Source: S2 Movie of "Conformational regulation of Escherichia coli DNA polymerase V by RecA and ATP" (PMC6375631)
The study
The authors use purified proteins, not living cells, to study how the error-prone polymerase complex pol V Mut (UmuD'2C plus one RecA) is switched on and off, using DNA synthesis assays, crosslinking and single-molecule FRET.

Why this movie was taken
It is one of three incubations that differ in whether and when the nucleotide ATPγS (a slowly hydrolysed ATP analogue) is supplied. Primer-template DNA carrying the donor dye Alexa Fluor 555 (green) is tethered to a glass coverslip. Pol V Mut made with the mutant RecA E38K/ΔC17 carries the acceptor dye Alexa Fluor 647 on RecA (red). Green and red overlap appears yellow/orange. The surface is imaged by TIRF with 561 nm excitation, as a single two-colour overlay. According to the text, pol V Mut is added 30 s and 500 µM ATPγS 60 s after acquisition starts. Acquired at 300 ms per frame, displayed at 26 ms per frame. No clock or scale bar is visible in the two frames checked; it is unsure whether the file starts at time zero.

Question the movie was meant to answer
Do the polymerase and DNA signals coincide at any spots, and if so, when and for how long?

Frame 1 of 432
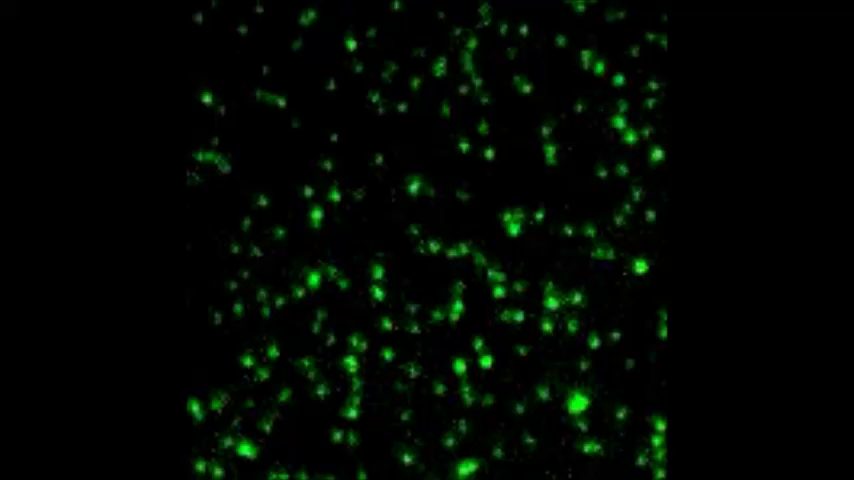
The system is a reconstituted *E. coli* translesion polymerase meeting its DNA substrate. Pol V Mut consists of UmuD′2C, whose UmuC subunit carries out synthesis, plus one RecA taken from a RecA filament. In the SOS response it copies past damaged bases at the cost of accuracy, so its access to DNA must be limited. Earlier biochemistry showed that pol V Mut needs ATP or ATPγS to bind primer-template DNA, and that ATP hydrolysis promotes its release. ATPγS, being hydrolysed slowly, should favour the bound state. The experiment asks whether the polymerase can join DNA without nucleotide, or only once ATPγS arrives. Because 561 nm light mainly excites the donor on DNA, strong acceptor signal should report energy transfer, which needs RecA within several nanometres of that dye.

At present the DNA appears to be without polymerase: donor spots are scattered over the coverslip, with no convincing acceptor signal coinciding with them. The brightest spots and short chains probably hold several DNA molecules too close to resolve. Some dim spots look pale, but this could be leakage between channels or compression, so I would not call it binding. If the file starts at time zero, enzyme should arrive near frame 100 and ATPγS near frame 200.

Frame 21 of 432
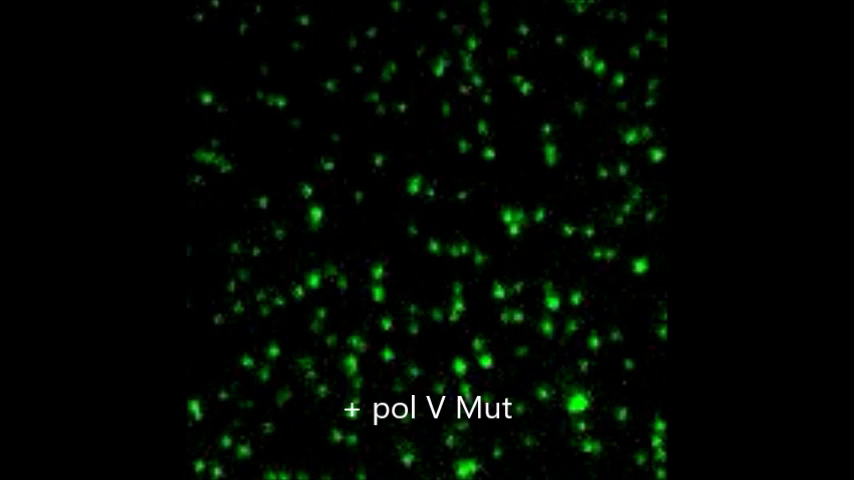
The polymerase is only now being introduced, according to the caption, so until this point the DNA has been alone and the interval serves as a no-enzyme baseline. Most DNA spots keep their places, as tethered molecules should, but several donor signals fade or vanish: a bright spot in a cluster is lost, and part of a chain disappears within the first few frames. With no polymerase yet present, these losses are probably dye bleaching or blinking, or occasionally DNA leaving the surface. Later donor dimming alone therefore cannot be read as energy transfer to RecA; it would need a matching rise in acceptor signal.

No DNA spot shows convincing, lasting acceptor signal. One faint spot looks slightly redder, but it was already pale before enzyme addition and is within the flicker.

The caption comes much earlier than my predicted frame 100, so the file is trimmed or frames were skipped, and my frame 200 estimate for ATPγS is also unreliable.

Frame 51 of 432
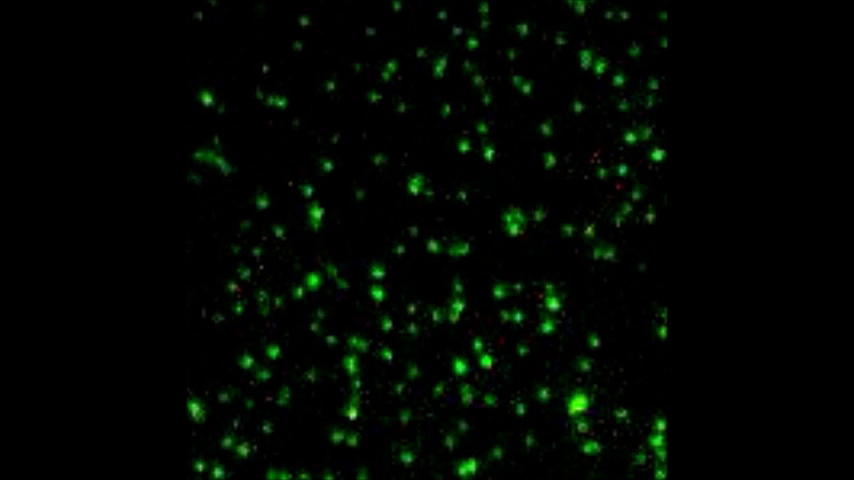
Pol V Mut has probably begun to reach the coverslip, but without ATPγS it is not settling on the DNA. From about 6 s after the enzyme caption, weak acceptor specks become more frequent. Most lie between DNA spots or at their edges, and I cannot follow any one of them over time. They could be labelled RecA passing through the evanescent field or briefly touching glass, weakly excited by the 561 nm light, though some may be noise.

The brightest donor cluster is the exception. Acceptor signal flickers there over the last 3 s or so, flaring in single frames and nearly absent between them, with its strongest flare one frame before the current one. Its donor is near display saturation and does not visibly fall, so this could be repeated brief encounters with one of several DNAs, or enzyme touching glass beside them. It would need to hold steady before I call it binding.

Several DNA spots disappear late and abruptly, including an isolated bright one, without acceptor signal replacing them. Bleaching, blinking or DNA loss, perhaps during fluid addition, explains this better than energy transfer. So far this fits the known nucleotide requirement, but unseen brief contacts or donor-distant binding remain possible.

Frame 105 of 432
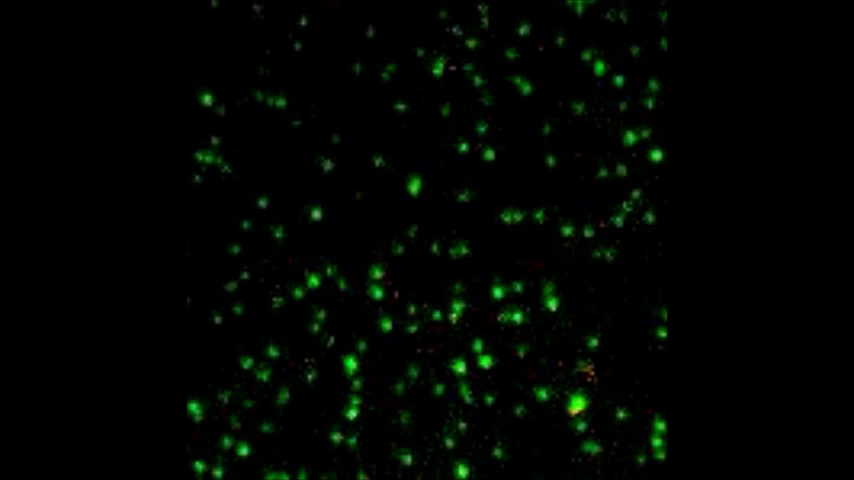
Pol V Mut now touches DNA and glass repeatedly, but it is not staying on the DNA. At one end of a short DNA chain, where donor is weak, a compact, strong acceptor signal appears past the middle of the interval and lasts only two frames, about 0.6 s. It is the clearest candidate so far for energy transfer to RecA, although labelled enzyme briefly stuck to nearby glass remains possible. The upper DNA spot of a close pair shows weaker acceptor signal at its edge several times, strongest at that same moment, then returns to donor. This could be repeated short contacts or a fluctuating background.

The brightest cluster keeps flickering with acceptor for about 7 s, then shows only occasional flashes; one returns at its edge now. The signal never holds steady and the donor does not drop with it, so it falls short of stable binding.

Away from resolved DNA, compact acceptor spots stay in place for up to about 2.4 s. They are probably labelled RecA stuck to glass, so persistence alone does not prove DNA binding. Another cluster brightens briefly, then loses much of its donor signal without acceptor gain, favouring dye loss or DNA departure. Most DNA still lacks detectable polymerase, as expected without nucleotide.

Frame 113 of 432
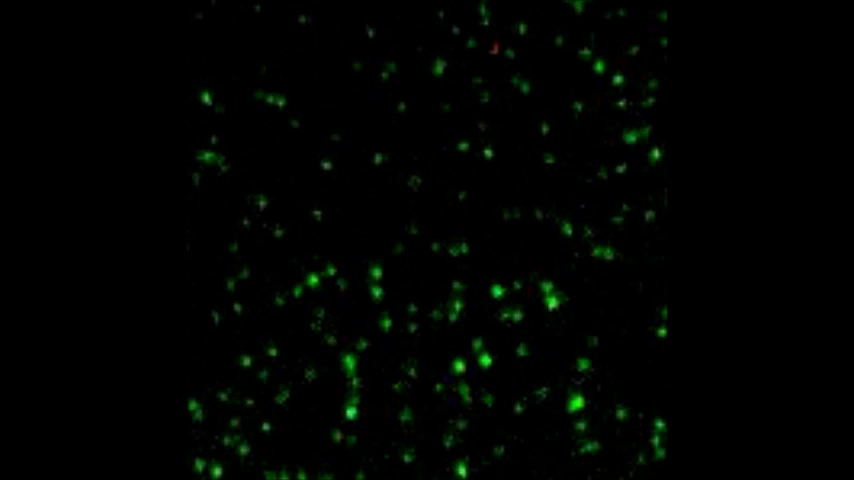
Pol V Mut still makes only fleeting contacts and does not settle on the DNA. The acceptor signal at the edge of the brightest DNA cluster lasts one more frame, then is gone two frames later, and the specks by its neighbour go too. If it was energy transfer to RecA, the contact was short, as expected for enzyme lacking the nucleotide that holds it on DNA. One end of a DNA chain turns mixed for about a frame, then returns to donor.

Other acceptor flashes, including a compact one now, appear away from resolved DNA, so they are probably labelled RecA touching glass. They warn that a flash beside DNA need not be binding.

An isolated bright DNA spot abruptly loses most of its donor signal early on without acceptor gain, favouring bleaching or DNA departure. Many spots then dim together in the last frame, too synchronously for independent binding or bleaching; focus, illumination or compression is likelier. Nothing yet marks ATPγS arrival.

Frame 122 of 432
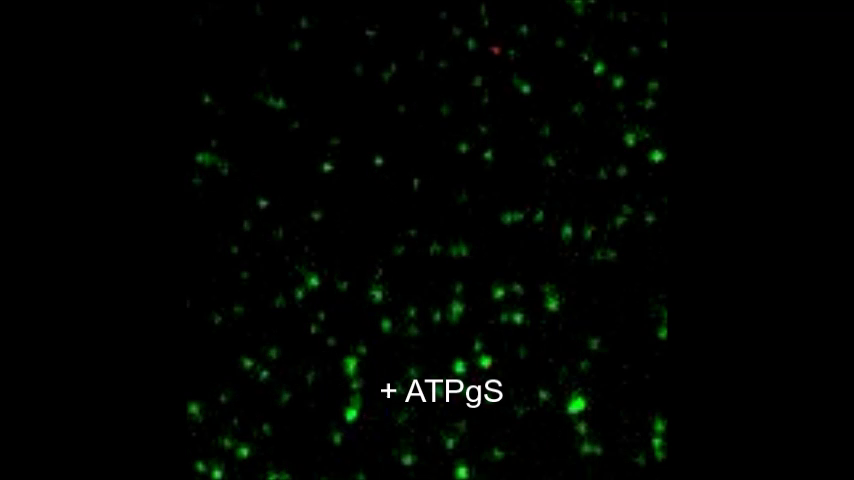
ATPγS is only now reaching the sample, so this interval closes the no-nucleotide phase: pol V Mut has been present for about 30 s, yet no resolved DNA spot has held steady acceptor signal, and the brightest cluster's flicker has died away. The captions for enzyme and ATPγS lie about 100 frames apart, matching 30 s at 300 ms per frame, so the file probably starts about 24 s late rather than skipping frames.

The compact acceptor signal away from resolved DNA was more than a flash: it holds its place for about 2.7 s, fluctuating weakly. No donor was visible there beforehand, so labelled RecA is probably stuck to the glass, directly excited by 561 nm light. A dark or fully quenched donor cannot be ruled out, so nucleotide-free binding is not excluded.

The field-wide donor dimming persists, only partly recovering, which still points to optics or fluid addition rather than to many DNAs binding at once. One DNA spot brightens sharply and then falls back, and the upper spot of a close pair loses most of its donor, both without acceptor gain, favouring dye or tether fluctuations. A response to ATPγS cannot be judged yet; lasting acceptor signal appearing at existing DNA spots would be the evidence.

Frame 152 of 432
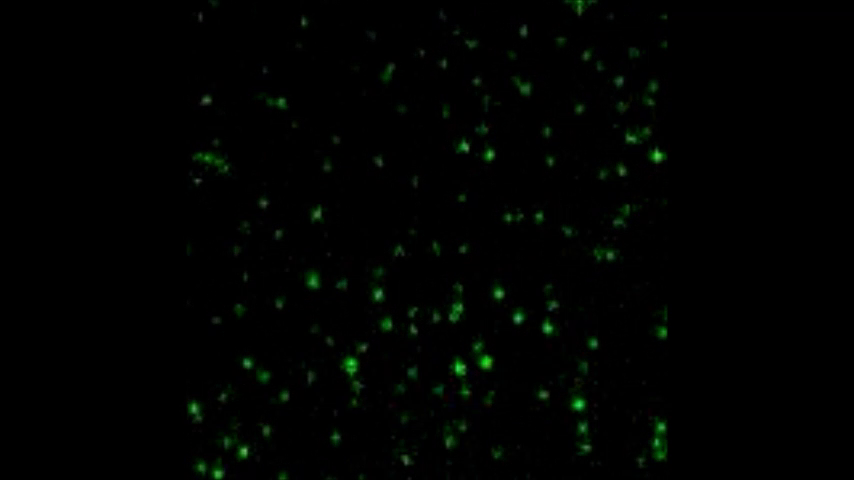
ATPγS is now being delivered, but over these roughly 9 s pol V Mut does not visibly settle on the DNA. No resolved DNA spot gains lasting acceptor signal, and acceptor specks are, if anything, scarcer. Nucleotide probably still has to mix to the surface, occupy the polymerase's ATP site and bring an active complex to a primer end. A lag therefore does not argue against ATPγS-dependent binding.

The glass-associated acceptor signal fades within about 1.5 s and is then gone, so that labelled RecA either bleached or came off.

The DNA keeps losing donors: the lower member of a bright vertical pair, a bright spot near the lower edge and an isolated bright spot each vanish without acceptor gain. Bleaching or DNA departure fits better than energy transfer. A donor spot also appears below a dimmed cluster at the end, perhaps a dye recovering from a dark state or DNA shifting on its tether.

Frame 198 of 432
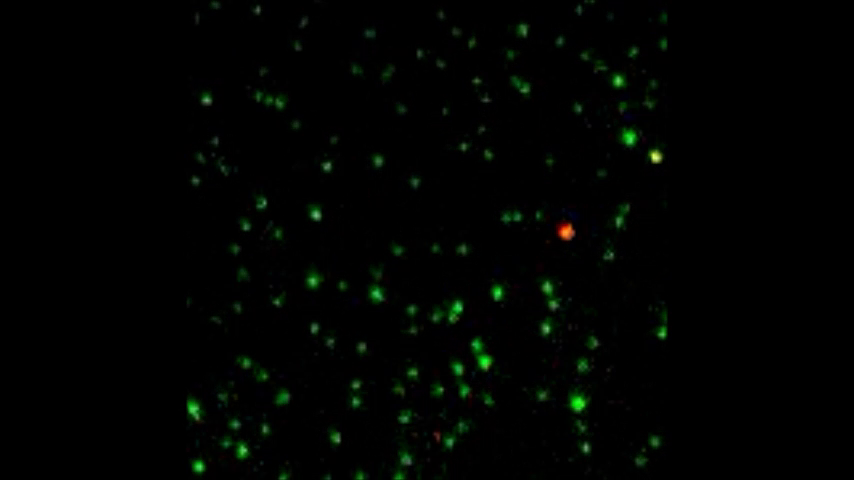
Pol V Mut has probably begun to engage primer-template DNA, about 21 s after the ATPγS caption. A bright DNA spot first turns mixed for a single frame, some 14 s after the caption. Later, one end of a compact DNA cluster turns mixed for about 1.2 s and reverts. As it does, two established DNA spots on the same side of the field gain acceptor signal together, and both keep it through the current frame, again about 1.2 s. One moves from mixed towards mostly acceptor; the other stays mixed. Strong acceptor emission exactly at DNA positions is what energy transfer to RecA predicts. Donor remaining in the mixed spot could mean a longer dye separation, or several DNA molecules with only some occupied.

The mixed spot's donor had also stepped up by about half roughly 3 s before its acceptor appeared. Protein binding can brighten Cy3-like dyes on DNA (PMC5180085), so this may mark an earlier contact, but ordinary dye fluctuation would look the same.

ATPγS probably lets the complex hold the primer end. An intense acceptor spot away from resolved DNA, lasting about 1.2 s, shows that other contacts continue. Another faint DNA spot is engaged for two frames. Several bright donors are also lost without acceptor gain, which still favours bleaching or DNA departure.

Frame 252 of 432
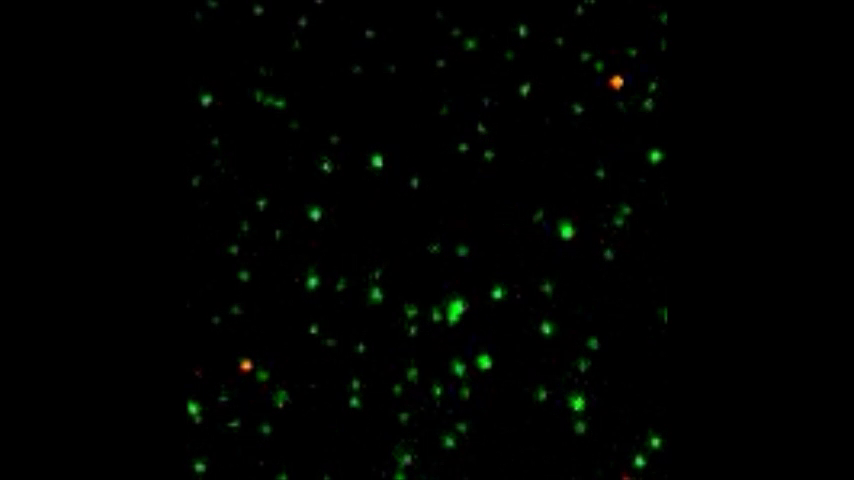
Pol V Mut now engages primer-template DNA for seconds at a time, strengthening the case that the acceptor signals are binding. The mixed DNA spot keeps its acceptor for about another 11 s, then loses it within one frame while donor stays. The strongly acceptor spot lasts about 3 s more; its acceptor falls and bright donor takes over at the same place within about three frames. That reciprocal exchange is what ending energy transfer predicts, and it shows the DNA and its donor survived.

Other DNA spots join in. One carries acceptor for about 6 s, reverts for about 4 s, then regains it; another turns mixed for nearly 8 s and still holds it. A cluster's lower end first becomes a brighter donor, then turns strongly acceptor for about 2.5 s and reverts. A further spot is mostly acceptor for about 0.9 s.

In solution, the same mutant complex with ATPγS stays on primer-template DNA for at least 4 min (PMC4001326). Bleaching or blinking of RecA's dye, or a move away from the donor, may therefore explain these endings as well as release does. The cluster's lower end and the formerly strong acceptor spot both stay brighter donors than before engagement, which may mean that protein remains, though dye fluctuation could contribute. Most DNA remains without detectable polymerase.

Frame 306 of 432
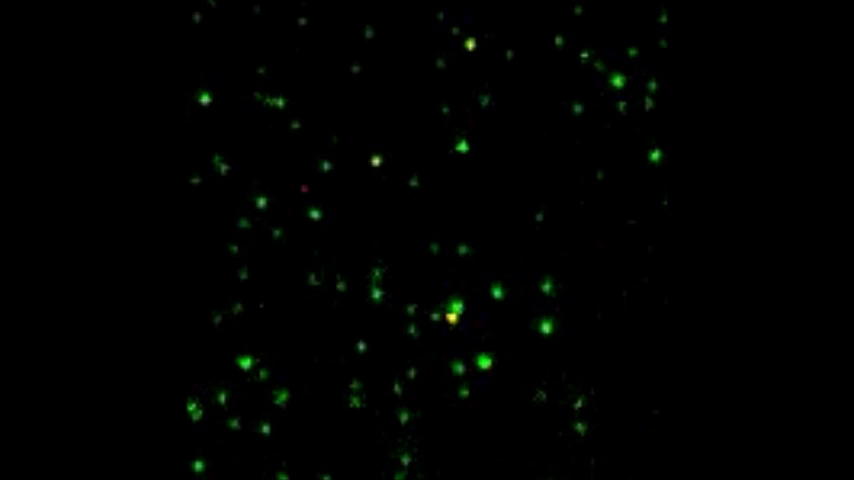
Pol V Mut's engagement of DNA under ATPγS is intermittent, with single acceptor bouts lasting seconds. The bright donor spot below the large cluster turns mixed three times, for about 3, 1.5 and 2 s, separated by donor-only gaps of about 0.6 and 1.2 s. The bouts reach similar acceptor levels and switch within a frame or two. With arrivals this rare, such short gaps suggest RecA's dye blinking or moving in one bound complex more than repeated release and replacement, but neither is proven.

The two spots already mixed revert to donor, after about 7 s, with a brief donor-only gap, and about 9 s more. Another DNA spot becomes almost purely acceptor for about 4.5 s, mixed for about 5 s, then dark for about 2 s before returning as a donor brighter than before. The dark phase suggests that the donor itself blinked.

A fourth spot is mostly acceptor for about 3 s, reverts, then is weakly mixed; one near the upper edge is mixed for the last 4 s or so, and the cluster's lower end flickers mixed. An intense acceptor spot without visible donor lasts about 0.9 s.

An isolated DNA spot that had earlier been strongly acceptor loses its donor within one frame without acceptor gain, as a single bleaching dye or departing DNA would. Only a few DNAs are engaged at once.

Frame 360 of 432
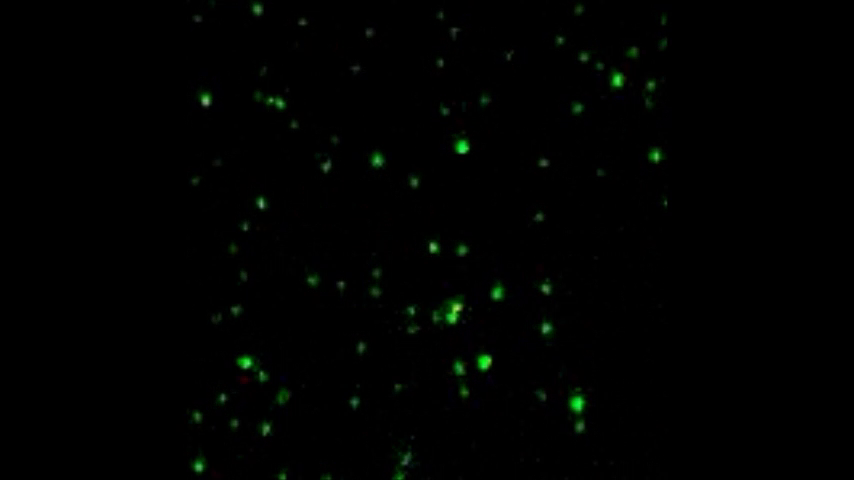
Pol V Mut continues reversible engagements with primer-template DNA under ATPγS. The best new example is a dim DNA spot above the large cluster: it becomes strongly acceptor for about 6.6 s, loses acceptor within a frame, and returns as a donor about three times brighter than just before. Energy transfer followed by acceptor loss explains the switch. The brighter donor may reflect protein still beside the dye, or a dye leaving a dim state, since this spot had been brighter early on. Another DNA spot is mostly acceptor for about 0.9 s, then donor again.

The bright DNA below the cluster turns mixed again for about 3.3 s, while a distant bright spot that was engaged earlier flashes mixed for a single frame. Repeat binding or a recovering acceptor would both fit. The engagement near the upper edge ends after about 10 s in all when both signals vanish together, so donor bleaching or DNA departure explains it better than release.

A strong acceptor spot away from resolved DNA lasts about 3 s, then returns weakly about 2 s later. It may be enzyme on glass, or on DNA whose donor is dark. The cluster's lower end has reverted to donor, while its upper end flickers mixed in isolated frames and more often in the last 2 s.

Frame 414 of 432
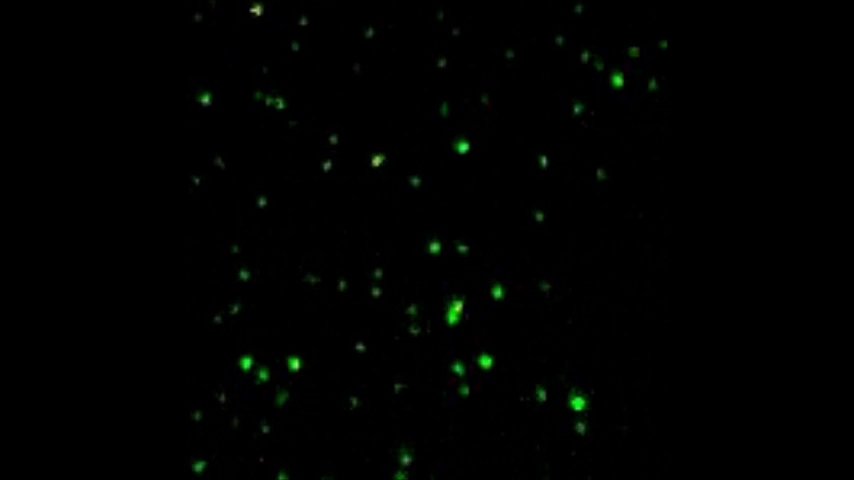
Pol V Mut still engages primer-template DNA, and one site shows a polymerase signal before its DNA becomes visible. Where no donor was resolved, almost pure acceptor appears, lasts about 4.5 s, becomes mixed for about 2.4 s, then gives way to bright donor at the same place within one frame. DNA was there with much of its donor emission drained by efficient transfer to RecA, until the enzyme left or the acceptor bleached. The complex may have landed already assembled, or bound DNA whose donor was dark. Acceptor spots away from resolved DNA therefore need not all be glass contacts; some may be occupied DNA.

The stepwise loss of acceptor-dominated emission through a mixed state suggests that the two dyes changed distance or brightness before the signal ended.

A DNA spot above the large cluster, mixed in earlier intervals, is donor-only for a while and then weakly mixed again for about 7 s. One at the upper edge, whose donor appeared only shortly before, is weakly and intermittently mixed over about 11 s. The cluster's upper end fluctuates between mixed and mostly donor, and the bright DNA below it flashes acceptor twice for single frames, suggesting brief contacts or acceptor blinking. The first spot to stay mixed for many seconds loses its donor within one frame without acceptor gain, so bleaching or DNA loss continues.

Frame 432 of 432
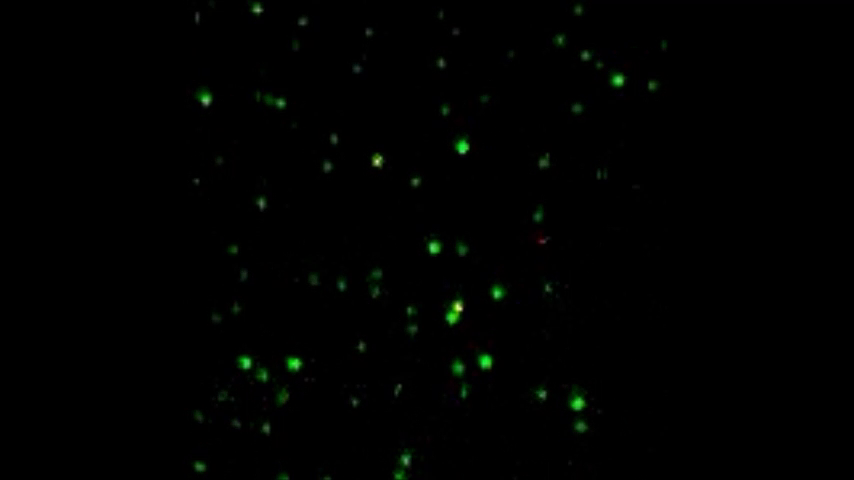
Pol V Mut completes its clearest on-off cycle yet on a DNA molecule near the edge of the field. The spot is donor at first, turns mixed, becomes almost pure acceptor, goes dark for one frame, then passes through a mixed frame back to donor at about its earlier level, with the whole episode lasting about 2.7 s. Donor loss matched by acceptor gain, then reversed on the same DNA, strongly supports energy transfer to RecA over glass sticking, although release and acceptor bleaching still look alike.

The cluster's upper end briefly reverts to donor, then is mixed, with fluctuating strength, for the last 4 s or so, while a DNA spot above it alternates between states, suggesting rebinding, changing dye distance or blinking. The upper-edge engagement ends with donor surviving. A weak acceptor signal away from resolved DNA could be hidden DNA or glass contact.

Overall, coincidence before ATPγS was brief or flickering, without matched donor loss, and afterwards lasted up to about 12 s, on few DNAs at once. That fits nucleotide-gated binding, but needs the companion incubations to establish it.

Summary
Pol V Mut is UmuD′2C carrying one RecA. Earlier biochemistry showed that it needs ATP or ATPγS to hold primer-template DNA, and that ATP hydrolysis releases it (PMC4001326), which limits its error-prone synthesis. Here, a donor dye on DNA reports RecA's acceptor dye when the two come within several nanometres. Times below count from acquisition start and assume that the file begins about 24 s late, as its captions imply.

Before enzyme (24–30 s), DNA showed donor signal without acceptor. With enzyme but no ATPγS (30–60 s), acceptor touched resolved DNA for one or two frames at a time and flickered for about 11 s at the brightest cluster (about 36–47 s), without visible donor loss. After ATPγS, nothing appeared at first except a one-frame flash near 75 s. Clear signals began at about 82 s (frames 192–195), and acceptor bouts of roughly 1–12 s then recurred until the end, near 154 s. Several DNAs lost donor, gained acceptor, then recovered donor, strongly supporting energy transfer. About 15 sites were engaged at some time, but only up to about four strongly at once. Throughout, many donors disappeared without acceptor gain, probably by bleaching or DNA loss.

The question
Yes, polymerase and DNA signals coincide, and steady coincidence appears only after ATPγS. Without it, contacts at resolved DNA lasted one or two frames (for example frames 87–88), apart from the brightest cluster's flicker (frames 40–78), which may be enzyme touching glass or repeated brief encounters. After frame 122, signals lasting over a second begin at frames 192–195 and recur to frame 432. The longest uninterrupted one lasts about 12 s (frames 195–234); most last a few seconds.

The movie answers when clearly, but how long the enzyme stays only partly, since loss of acceptor could mean release, bleaching or blinking. With ATPγS, this mutant complex stays on primer-template DNA for at least 4 min in solution (PMC4001326), so bouts of seconds may underestimate binding. Elapsed time alone is an unlikely cause: in the companion movie without ATPγS, about 94 s with enzyme gave diffuse acceptor signal and one short spot away from DNA, but no strong acceptor on DNA. With enzyme activated beforehand, acceptor appeared on DNA about 6 s after its caption. Together these support nucleotide-gated binding.

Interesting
1. Lasting engagement lagged the ATPγS caption by about 21 s, against about 6 s for preactivated enzyme in the companion movie. This could reflect mixing, nucleotide binding or slow activation of the complex. The lag is fairly certain, its cause unknown. A tracer dye timing nucleotide arrival, with varied preincubation, would separate these.

2. Acceptor bouts on one DNA could recur after gaps of about a second at similar brightness (frames 266–293), and six of the engaged sites afterwards showed donor at least 1.5 times brighter than before, while most unengaged spots barely changed. Protein can brighten Cy3-like dyes (PMC5180085), so the polymerase may have stayed while its acceptor blinked or bleached; dye fluctuation or several DNAs per spot could also explain it. The brightening is clear, a protein cause speculative. Alternating direct excitation of the acceptor, on sparser DNA, and enzyme without acceptor dye would test it.

3. Some engagements were almost purely acceptor, others mixed, and a few moved from one to the other; one acceptor signal preceded visible donor at its site (frames 391–414). RecA may sit in different positions on UmuD′2C; crosslinking has already suggested several RecA–UmuC arrangements (PMC4374754). Mixed spots may instead contain unoccupied DNA, and donor beneath a bright acceptor is hard to quantify in a compressed overlay. The difference is clear, a conformational cause speculative. Single-molecule efficiency traces from the raw channels, with dyes at other positions, could distinguish these.

